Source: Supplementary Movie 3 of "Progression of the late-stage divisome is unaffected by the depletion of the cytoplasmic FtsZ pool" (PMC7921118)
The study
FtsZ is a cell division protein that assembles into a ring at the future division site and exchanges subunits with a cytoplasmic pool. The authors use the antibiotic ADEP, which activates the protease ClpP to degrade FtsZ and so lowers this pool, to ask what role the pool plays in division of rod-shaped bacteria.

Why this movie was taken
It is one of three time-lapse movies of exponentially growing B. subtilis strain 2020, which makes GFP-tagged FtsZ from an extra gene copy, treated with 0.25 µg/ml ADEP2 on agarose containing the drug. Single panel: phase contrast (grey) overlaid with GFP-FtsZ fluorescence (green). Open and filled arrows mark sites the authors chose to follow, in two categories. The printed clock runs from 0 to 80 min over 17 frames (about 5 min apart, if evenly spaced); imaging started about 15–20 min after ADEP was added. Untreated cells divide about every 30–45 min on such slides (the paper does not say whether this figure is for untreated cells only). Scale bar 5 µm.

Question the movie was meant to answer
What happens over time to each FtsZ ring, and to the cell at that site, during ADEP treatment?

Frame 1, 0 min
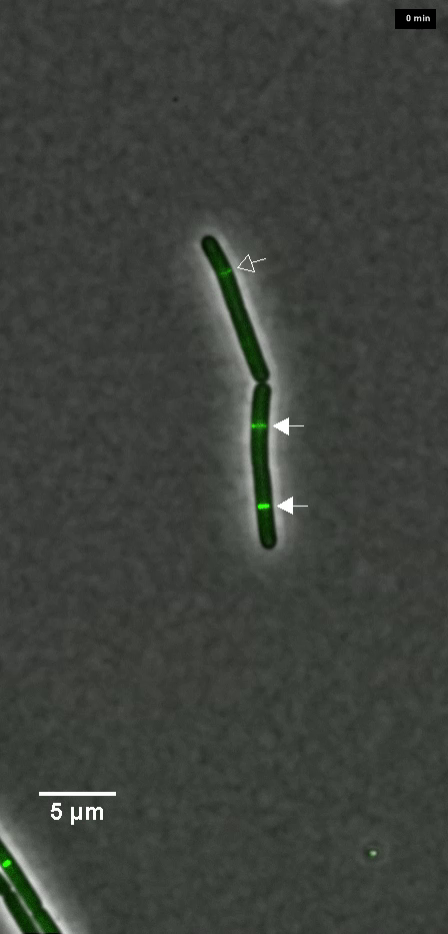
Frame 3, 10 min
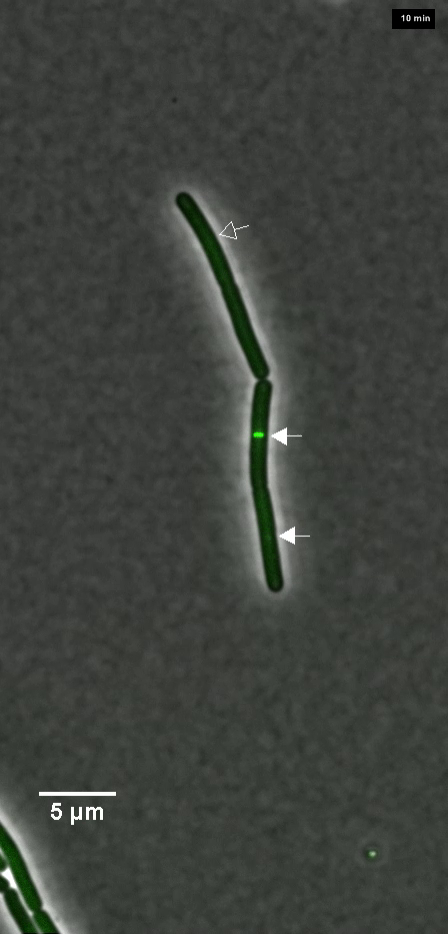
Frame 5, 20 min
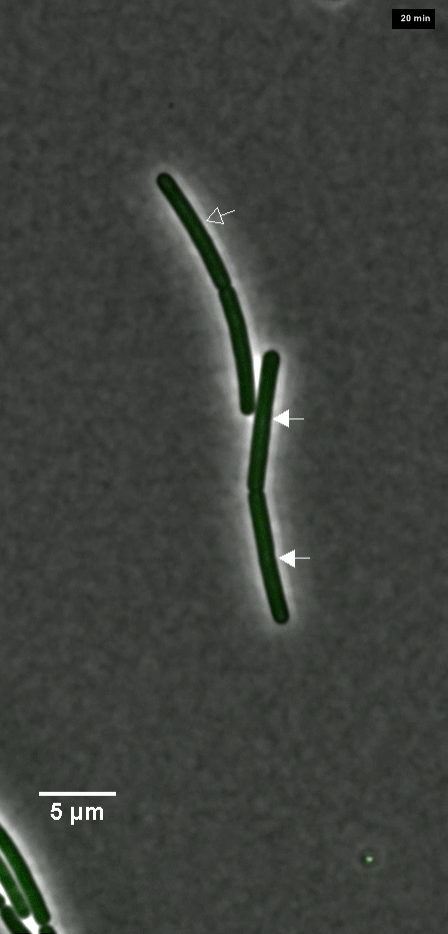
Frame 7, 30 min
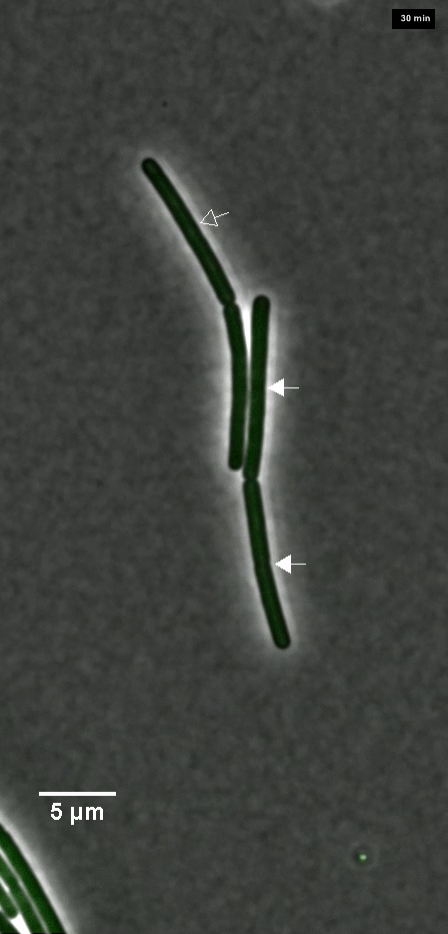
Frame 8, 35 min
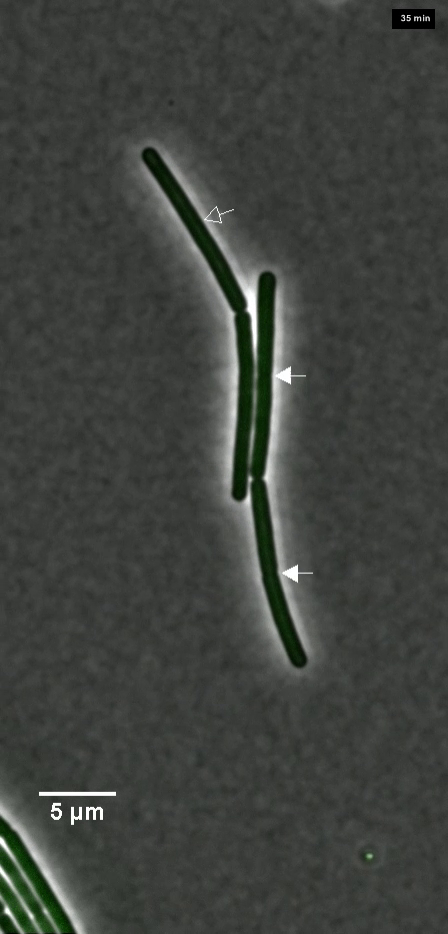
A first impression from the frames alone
A ring not yet visibly constricted at 0–5 min, after 15–25 min in ADEP, tightens and closes while another full-width ring dissolves: commitment may come before visible constriction. Seen: at 0 min both rings span the cell. The open-arrow ring is fainter and fades by 5–10 min without narrowing. The filled-arrow ring becomes sharper and brighter at full width by 5 min (two lobes at the flanks, as expected for a hollow ring seen edge-on), narrows by 10, is a focus by 15 and gone by 20. My earlier estimate was a peak rise of about 40% but a summed rise of only about 14%, so the change is mostly packing. Known: in B. subtilis, condensation of FtsZ filaments into a dense ring precedes and promotes constriction. Inference: the point at which a ring no longer needs the pool may be a density or condensation state reached before the envelope visibly constricts, so 'constricting versus not constricting' may be too coarse a predictor of fate. Constriction too slight to resolve at 0–5 min is the main alternative.

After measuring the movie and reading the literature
Some unpinched division rings already survive FtsZ loss
When an antibiotic drains the supply of FtsZ, six of seven marked rings that closed still spanned the cell at the first frame, as did all four that dissolved; the paper's figures and a companion study already show this and tie survival to arrival of the wall-building enzyme PBP2B.

Bacteria divide by tightening a ring built on FtsZ. Here a drug destroys free FtsZ. The first reader noticed that a ring still spanning the cell went on to close while another full-width ring dissolved, and proposed that commitment precedes visible narrowing and may be a matter of ring density.

Several tests this needs cannot be run: Movies 1-3 have no PBP2B marker, no untreated control is provided, free FtsZ is not measured separately, and the authors chose the rings.

The sighting holds. The middle ring is as wide as its cell at 0 min (ratio 1.03), nearly so at 5 min (0.95), then 0.68 and 0.31. The open-arrow ring loses 61% of its signal in five minutes without narrowing. The lower ring, at 0.87, shows that the measure detects constriction. Across four movies, 6 of 7 closing rings and 4 of 4 dissolving rings are full width at the first frame; one closing ring stays so for ten minutes. Slight narrowing of the main ring by 5 min is possible.

Some measurements go against the first reader. The main ring's total rises 22-25%, not 14%, so it still gains FtsZ. Brightening is not general: three of five full-width closing rings in Movies 1-3 stay flat or dip from 0 to 5 min, and one dissolving ring gains 29%. Axial thickness is below resolution, so condensation is untested. Methods place the start of imaging at the onset of pool loss, so the movie does not show that the ring had stopped needing the pool.

That fate can be decided at full width is not new. Fig. 2b shows a full-width 'late' ring and a mixed-fate intermediate class (52 of 178 close), and Fig. 4 draws the switch at full diameter. The paper's predictor is PBP2b: 0 of 113 without, 174 of 174 with. Whitley et al. (PMC8079713) found with other inhibitors that 29-40% of mature, unconstricted rings still constricted, with PBP2B strongly and FtsZ weakly related to fate.

Density as the switch is therefore disfavoured. In Movies 1-3 the six filled rings do exceed the three open ones in total FtsZ, but in Movie 4 a closing and a dissolving ring start with similar FtsZ (72 vs 63) and very different PBP2b (26.5 vs 5.0). That is one pair, and the dissolving ring too shows a weak PBP2b band at 4.5 min, so it fits the published rule without proving cause.

Best reading (about 75%, inferred for this strain): these are mature rings receiving their wall-synthesis machinery. Whether FtsZ amount adds prediction beyond PBP2b needs raw two-colour data.

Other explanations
1. FtsZ density/condensation is itself the switch (about 0.1). For: in Movies 1-3 all 6 filled rings have a larger sum at 0 min (5228-11652) than all 3 open rings (2752-3807). Against: the peaks nearly touch (filled minimum 97, open maximum 90); Movie 4's pair differs little in FtsZ but about fivefold in PBP2b; author selection, between-movie scaling and ring age confound; axial thickness unresolved; PMC8079713 finds FtsZ only weakly correlated with fate.
2. Constriction already under way but unresolved (about 0.3 for MID at 5 min; about 0.1 for Movie 1's top ring over 0-10 min). For: MID model diameter 0.79 µm at 5 min. Against: MID ratio 1.03 at 0 min; Movie 1's top ring 1.01-1.07 for 10 min; LOW's 0.87 is detected. Very small ingrowth cannot be excluded in widefield.
3. The pool was only partly depleted and the surviving ring used it to mature (compatible with the best explanation; about 0.5 as a contributor). For: MID's sum rose 25%, and Methods place the start of imaging at the assumed onset of detectable pool loss. Movie 4's filled FtsZ band also rises (peak 72 to 143 by 18 min), though cell red background rises too (36 to 56). So 'no longer needs the pool at 0 min' is not established.
4. Focus, tilt or display artefact (under 0.05). Against: neighbouring rings in the same frame change in opposite directions and the pattern repeats.

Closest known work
PMC7921118 (source, opened): same cells and outcomes; its figures place stability at full-diameter rings and tie it to PBP2b. No per-ring width or intensity curves.
PMC8079713 (Whitley et al. 2021, opened in part), nearest independent paper: mature rings are thin, unconstricted and brightening. PC190723 prevented 71% of mature rings (N = 56) and 5% of constricting rings (N = 66) from going on; PC58538, which prevents filament assembly, prevented 60% (N = 52) and 6% (N = 33). Fate follows PBP2B, FtsZ only weakly; it cites the ADEP study as similar. Differs in drug and in not degrading FtsZ. It already tests the first reader's idea.
PMC10994842, PMC5108771 (abstracts in search results only, not opened): wall synthesis drives PBP2B motion; Z-rings appear to disassemble when late proteins are depleted. Background only.
Left as new: only the width and intensity time courses of 11 author-marked rings.

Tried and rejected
Phase-dark width at rings (corrupted by green in the overlay). Least-squares ring fits stuck at starting diameters, replaced by a grid fit and side-wise half-maximum width. Axial thickness as a condensation measure (diffraction-limited). Whole-cell green as a pool estimate (slow steady fall, confounded by bleaching and autofluorescence). Movie 4 peak-maximum readings, replaced by background-subtracted profiles; its later cell widths (1.25-1.33 µm) include the touching neighbour and were not used. Brightening at full width as a general sign of survival: fails in 3 of 5 rings and occurs in one dissolving ring.

